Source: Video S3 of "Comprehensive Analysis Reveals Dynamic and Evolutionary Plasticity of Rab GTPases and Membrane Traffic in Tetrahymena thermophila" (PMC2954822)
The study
The authors catalogue the Rab genes of this single-celled ciliate, compare them with Rabs of other organisms, check when they are expressed, and film GFP-tagged versions in living cells. Rabs are small GTPases that regulate membrane traffic, each on particular compartments.

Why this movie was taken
To follow one Rab, TtRabD20, over time. It is fused to monomeric GFP (green) and expressed from a cadmium-inducible promoter. The caption describes it as a label for late-stage phagosomes. The cytoproct is a fixed site at the posterior cell surface. Cells are alive and immobilised. Single panel, one channel; no clock, labels or scale bar. Images were collected at 1 per second and play at 10x; the file has about 200 frames, so about 200 s if none were dropped. Cells are roughly 50 by 20 µm.

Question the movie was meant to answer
How do the TtRabD20-GFP-labelled structures behave over time, and where in the cell?

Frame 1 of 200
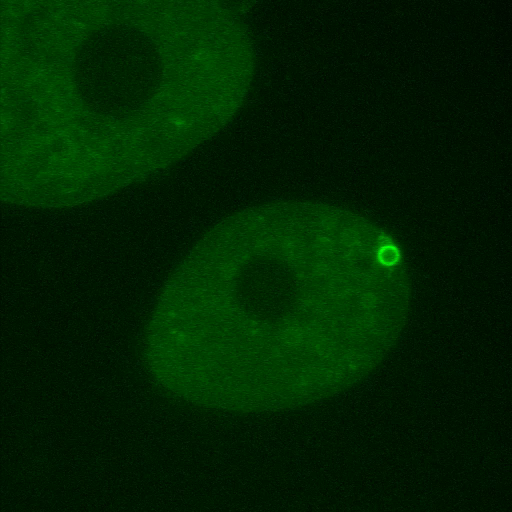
Tetrahymena feeds by sweeping particles into its anterior oral apparatus, where membrane closes around them as a phagosome. Work in ciliates shows that the phagosome then acidifies, fuses with lysosomes, digests its contents and finally empties undigested residue at the cytoproct, after which its membrane is retrieved. Rabs mark such stages: in their GTP-bound form they sit on a membrane and recruit tethering and fusion factors, and after GTP hydrolysis they can be extracted back to the cytosol. The movie asks where a compartment carrying TtRabD20 goes and how it ends.

At the start, the lower cell holds one strongly labelled vacuole, roughly 4 µm across if scaled to the cell, lying just beneath the surface. TtRabD20 is concentrated around its whole rim, as expected for a protein on the limiting membrane. Weaker label forms a wedge along the cortex beside this vacuole. In the preceding movie of this cell two other TtRabD20-rimmed phagosomes collapsed here one after the other while this one stayed closed, so the wedge is most likely the last of their membrane and this vacuole the next in line. The rest of the GFP is mostly diffuse, probably a cytosolic pool enlarged by induced expression, with faint puncta; the large round region that excludes it is most likely the macronucleus. The neighbouring cell shows no such ring in this plane. The position fits a late phagosome waiting beside the cytoproct, but one frame cannot show docking.

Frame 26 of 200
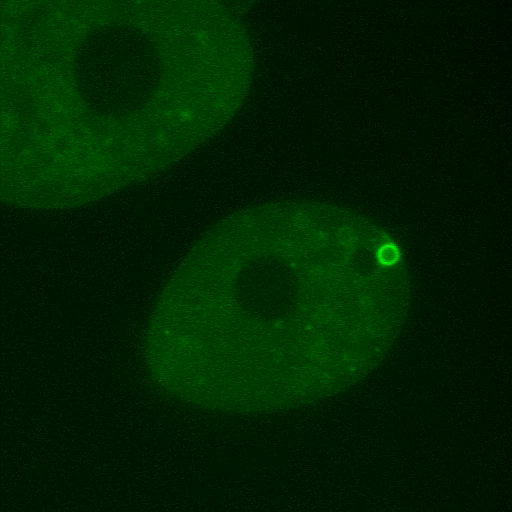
The TtRabD20 vacuole stays put for about 25 s, keeping its size, rim label and place under the cortex while small TtRabD20 puncta shift through the cytoplasm, some appearing briefly beside it. A freely carried phagosome would probably drift too, so it looks held at the surface, perhaps docked and waiting. Its closed, evenly labelled rim gives no sign that emptying has begun.

The wedge of label beside it thins to a narrow strip along the cortex. That membrane may be dispersing as vesicles, joining the vacuole or leaving the focal plane; the rim does not clearly brighten, so fusion is unproven.

Just inward, a compartment that excludes GFP and lacks a TtRabD20 rim enlarges gradually from a faint patch to about the vacuole's size. It is probably the contractile vacuole filling with water, which in Tetrahymena lies posteriorly, near the cytoproct. This would support a posterior location, but an unlabelled food vacuole entering focus could look similar; abrupt collapse and refilling would distinguish them.

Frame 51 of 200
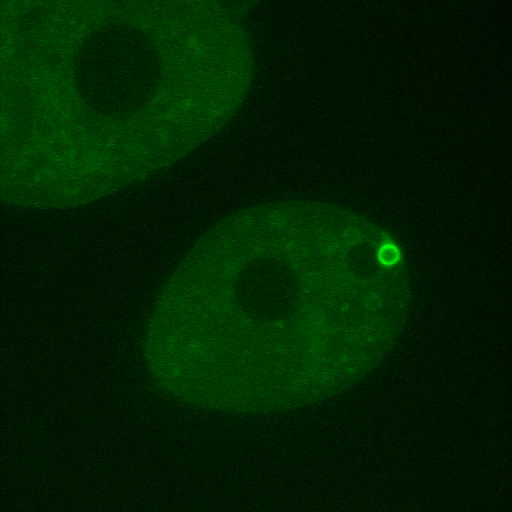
The TtRabD20 vacuole is still held under the cortex after about 50 s, its rim closed and its size steady, so nothing suggests emptying. Its surroundings are active: a small TtRabD20 patch sits against its flank, on the side away from the wedge, briefly at frames 28-29 and again from about frame 36 to 43, and each time it is then gone. Along the cortex on the other side, the wedge stays at roughly half its starting strength for most of this interval, then begins to gather into a compact cap against the vacuole by frame 51, so its membrane was never wholly lost. Vesicles probably visit or cluster there, but a patch that vanishes could have fused, detached or left focus.

The GFP-excluding compartment beside it keeps swelling smoothly, to roughly 5.5 µm, now wider than the vacuole. This strengthens the contractile vacuole reading, though it has not yet expelled its water.

Deeper in the cytoplasm, round bodies carry only faint TtRabD20, some as weak rims. If any are younger phagosomes, strong recruitment would come late; their identity is unproven.

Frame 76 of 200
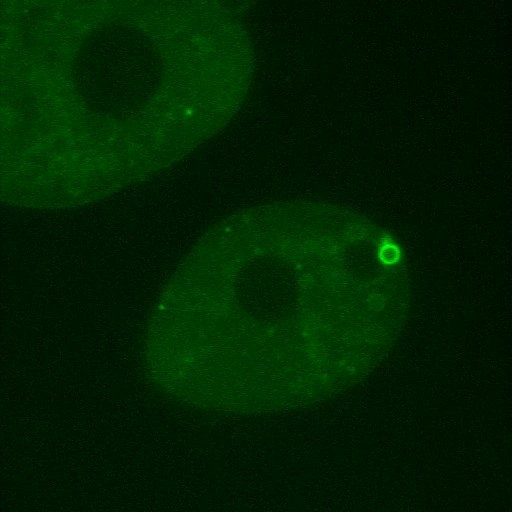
The TtRabD20 vacuole remains held at the cortex, its rim closed and at most marginally smaller, so emptying has still not visibly begun at about 75 s. The clearest change beside it is that TtRabD20-bearing membrane accumulates. The cap between vacuole and cortex becomes broader and brighter and now abuts the rim. Vesicles are probably gathering there faster than they leave, but membrane budding off the vacuole or moving into focus could look the same.

The GFP-excluding compartment widens by roughly another fifth, which means well over half again in volume if spherical. This sustained swelling without a TtRabD20 rim fits a contractile vacuole in diastole, although expulsion is still unseen.

Elsewhere, compact TtRabD20 puncta become more distinct. One beside the macronucleus stays nearly fixed for some 20 s before fading, others appear near the cortex, and one brightens in the neighbouring cell. They are probably small carriers, some transiently tethered, but none is seen travelling to the vacuole.

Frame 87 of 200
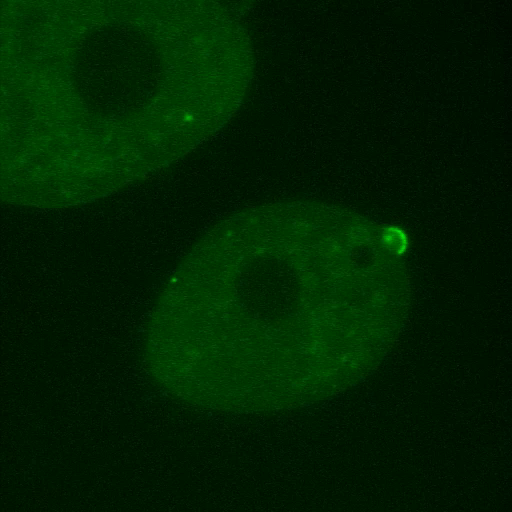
The phagosome opens at the cell surface, apparently emptying at the cytoproct after its long hold. Its TtRabD20 rim is still closed in frame 86, and one frame later it is a crescent bulging at the cell margin, so the change takes no more than about 1 s. The concave side carries cytosol-like GFP, so the phagosome membrane has probably fused with the surface and everted, with TtRabD20 still on its cytosolic face. The crescent lies nearly 3 µm from where the vacuole's centre was, over the cap, where another phagosome opened in the preceding movie; the cap therefore probably marks the cytoproct, with the phagosome waiting just beside it. About 40% of the local TtRabD20 signal leaves this plane at the same moment, through membrane spreading out of focus or some release of the Rab. Discharged residue is unlabelled, so its release is inferred. A compact TtRabD20 mass persists on the inner side, perhaps the earlier cap or membrane already being retrieved.

In the same second the GFP-excluding compartment shrinks to about 60% of its diameter, losing roughly three-quarters of its volume if spherical. The unchanged macronucleus argues against a focus shift. This abrupt collapse strongly supports a contractile vacuole in systole, and so a posterior site. Its contraction is unlikely to be the usual trigger: in the preceding movie two phagosomes opened while this compartment was still filling, and two collapses left the present phagosome closed.

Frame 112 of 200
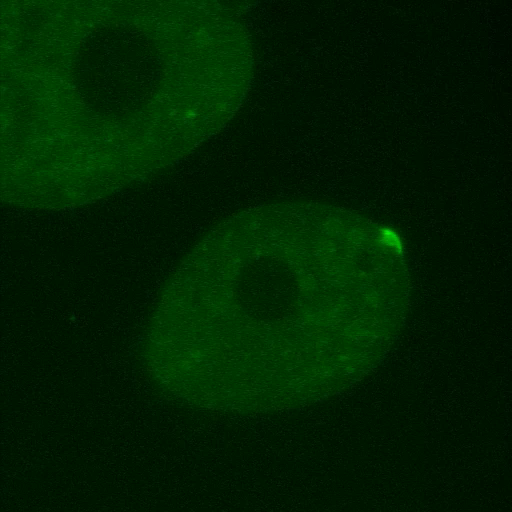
The cell appears to be taking back the emptied phagosome's membrane at the cytoproct. The everted bulge flattens to the cell contour within about 4 s, then changes slowly. TtRabD20 stays concentrated there for the next 20 s with little change in total signal, shifting from a thin crescent with a separate inner patch to a filled wedge tapering along the cortex. The membrane is probably folding inward or breaking into vesicles too crowded to resolve, while TtRabD20 remains bound rather than returning promptly to the cytosol. In ciliates generally, spent phagosome membrane is thought to be recovered by endocytosis at the cytoproct, but a tilted, collapsed sheet could also look filled. No puncta are seen leaving the wedge, so dispersal is unproven.

The neighbouring GFP-excluding compartment is gone by frame 88, a second after it began to collapse. After a pause of roughly 15-20 s a faint one reappears at about the same place near frame 105 and is clear by frame 112. Collapse followed by refilling is the test set earlier, and makes the contractile vacuole identity very likely.

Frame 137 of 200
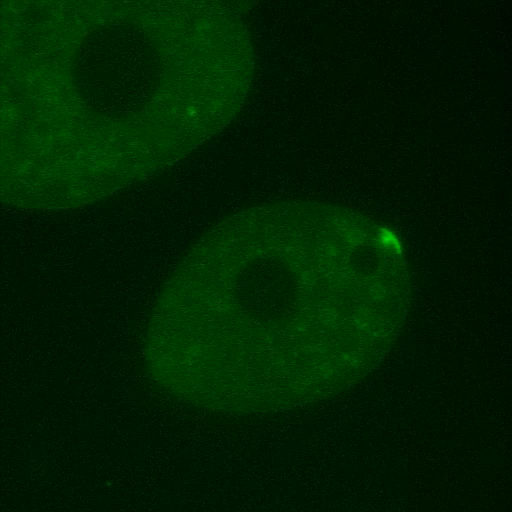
The cell keeps most of the spent phagosome's TtRabD20-bearing membrane at the cytoproct 50 s after opening, so clearing this patch is far slower than the opening itself, which took a second or less. The wedge draws in modestly: its brightest part shifts from the cortical edge to a compact inner mass, leaving a thinner tail along the surface, and its total signal falls by only about a tenth. Membrane is probably being gathered inward from the surface, with little visible loss, but bleaching or reorientation of a folded sheet could contribute. No carriers are resolved leaving it.

The contractile vacuole refills smoothly to roughly 5 µm, about three-quarters of its diameter before systole and so a little under half that volume, still without a TtRabD20 rim. Its water cycle therefore resumes while the membrane beside it remains uncleared.

Several round bodies in the posterior cytoplasm now show weak TtRabD20 rims more clearly. They may be earlier-stage phagosomes, but none brightens strongly or docks, so progressive recruitment remains untested.

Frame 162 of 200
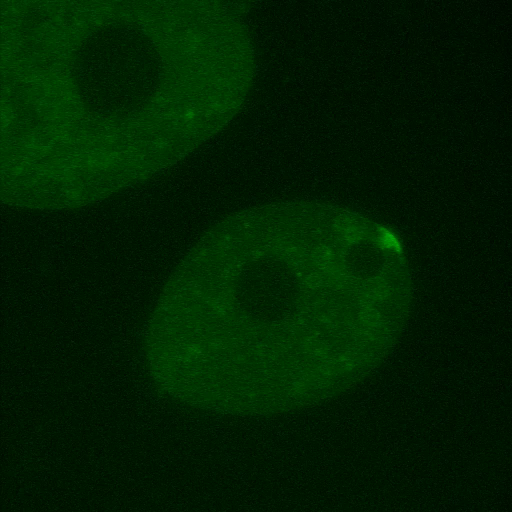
The cell now seems to be dispersing the spent phagosome's membrane slowly at the cytoproct. About 75 s after opening, the TtRabD20 wedge still sits there, but its compact bright core has broken into short-lived clumps and then a dimmer, more even fill, and its total signal drops by about a quarter. The surrounding cytoplasm dims only a few per cent, so bleaching alone probably does not explain this. Membrane may be fragmenting into vesicles or TtRabD20 may be coming off it, though the sheet could also be tilting out of focus. At frame 154 a compact punctum lies just inward of the wedge while the wedge's inner edge bears a small bud, but the punctum cannot be followed, so it is not proof of a departing carrier.

The contractile vacuole keeps filling smoothly and now nearly touches the wedge. At about 6.5 µm it regains its size before systole.

A round body with a weak TtRabD20 rim becomes clearer under the cortex beside the wedge and stays there. Its rim is now roughly twice as far above the cytosol as before the opening, though still weak. It could be another phagosome waiting near the cytoproct and beginning to gain TtRabD20, perhaps from the membrane beside it, but a shift in focus could also sharpen the rim, and it has not visibly docked.

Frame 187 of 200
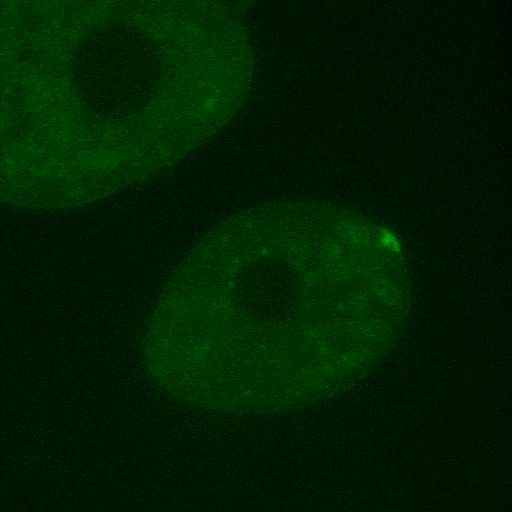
The contractile vacuole expels its water again. It fills to about 7 µm, slightly wider than before its first systole, begins to shrink at frames 184-185 and is gone by frame 186 while the macronucleus keeps its outline. A second abrupt collapse, about 99 s after the first, all but settles its identity and gives one full cycle. This time no phagosome opens: the weakly rimmed body beside the cytoproct stays round and labelled. That body may not be docked or mature, but in the preceding movie systole also twice left the strongly labelled phagosome waiting here closed. Systole alone therefore does not open even a phagosome held at this site, and its earlier coincidence with an opening was probably chance.

The spent phagosome's TtRabD20 patch becomes smaller, from a filled wedge to an uneven, two-lobed mass, and was already narrowing before systole. The membrane is probably still being retrieved piecemeal, although the collapse next to it may also have reshaped it. About 100 s after opening, retrieval is incomplete. A few TtRabD20 puncta linger beside the macronucleus, but none can be traced back to the patch.

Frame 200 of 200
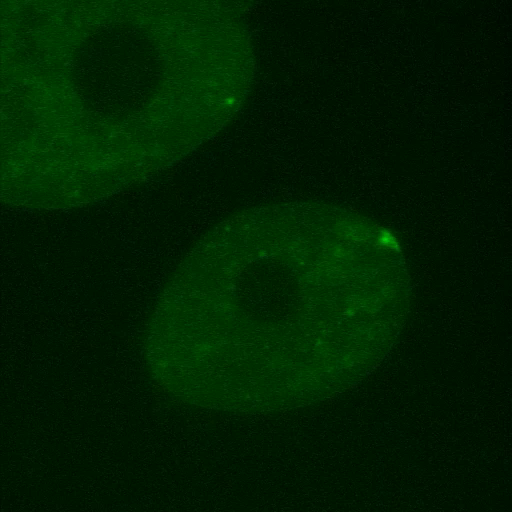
The cell still holds spent phagosome membrane at the cytoproct when the movie ends, about 113 s after opening. The TtRabD20 patch gathers from two lobes into a compact inner core with a tail tapering along the cortex. Its core brightens by about a quarter relative to the cytosol while its total signal hardly changes, so clearance is not steady; the membrane is probably being folded or clustered inward, though a tilting sheet could look similar. TtRabD20 therefore stays on much of this membrane well after exocytosis, and complete retrieval lies beyond the recording.

The contractile vacuole has not clearly refilled 14 s after systole, consistent with the lag in its first cycle. The weakly rimmed body beside the patch remains there without opening, its label still above the level before the phagosome emptied.

In the neighbouring cell, a loose TtRabD20 cluster gives way by frame 191 to a compact punctum nearer the cortex, which then stays almost fixed. It may be a tethered carrier, but continuity with the cluster is unproven. No carrier is seen leaving the cytoproct patch, so the membrane's destination remains open.

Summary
Tetrahymena digests food in phagosomes, then expels the residue at the cytoproct and recovers the membrane. TtRabD20 marks the limiting membrane at the end of this route. For about 86 s the cell holds one TtRabD20-rimmed vacuole, roughly 4 µm across, under its surface, while a cap of labelled membrane beside it thins, re-forms and grows. Between frames 86 and 87, in a second or less, the rim opens into a crescent at the cell margin over that cap, most likely exocytosis with the membrane everting. The bulge flattens within about 4 s. Local TtRabD20 signal in this plane drops by about 40% at opening, then stays as a patch that is steady for some 25 s, loses roughly another 35-40% relative to the cytosol by about frame 170, and finally gathers inward without further clear loss. The cell probably retrieves this membrane slowly.

A neighbouring compartment that excludes GFP, almost certainly the contractile vacuole, swells, collapses as the phagosome opens, refills from about frame 105 and collapses again by frame 186. Its cycle of about 99 s supports a posterior site; in Tetrahymena the contractile vacuole pores and the cytoproct both lie near the posterior end, though at different positions around it [PMC10565251].

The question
The movie answers partly. For one vacuole the sequence is clear: TtRabD20 sits on the whole rim of a vacuole held at the cortex (frames 1-86), the vacuole opens there within about 1 s (frames 86-87), and TtRabD20 persists at that site for the remaining 113 s (frames 112, 162, 200). Position beside a contractile vacuole, and opening where the preceding movie shows another phagosome opening, fit a late phagosome at the cytoproct.

The movie does not show when TtRabD20 is recruited to this vacuole, how the vacuole arrived, discharge of unlabelled residue, or where the membrane goes. Puncta move elsewhere, but none can be traced to or from the site. This is one event in one focal plane.

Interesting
1. Phagosome opening coincides with contractile vacuole systole within about 1 s, but the coincidence is probably chance. In the preceding movie of this cell two phagosomes opened while the contractile vacuole was filling, and three other systoles across the two movies opened nothing visible, two of them with this same phagosome waiting. Confidence that systole is neither needed nor sufficient is moderate, from three openings in one cell. Film many events with both organelles labelled, and shift systole timing with osmolarity.

2. TtRabD20 outlasts exocytosis by at least 113 s, so fusion does not promptly release all of it. It might act in retrieval. A weakly rimmed body beside the patch gains some TtRabD20 during this time, and in the following movie its rim brightens further against the patch, so membrane or Rab might pass to the next vacuole there. Persistence is well supported; the role and the transfer are guesses, and overexpression may prolong it. Use photobleaching to measure exchange, add a membrane dye, inhibit actin, and compare GTP-locked and endogenously tagged protein.

3. TtRabD20 membrane accumulates beside the phagosome before opening, at the place where it then opens. The wedge present at the start is most likely left over from the two phagosomes that opened in the preceding movie; its later growth could be vesicles preparing fusion, or leftover membrane regathering. Accumulation is moderately certain, since focus could contribute; the source of the growth is unknown. Photoconvert the cap or rim and follow it in fast z-stacks.

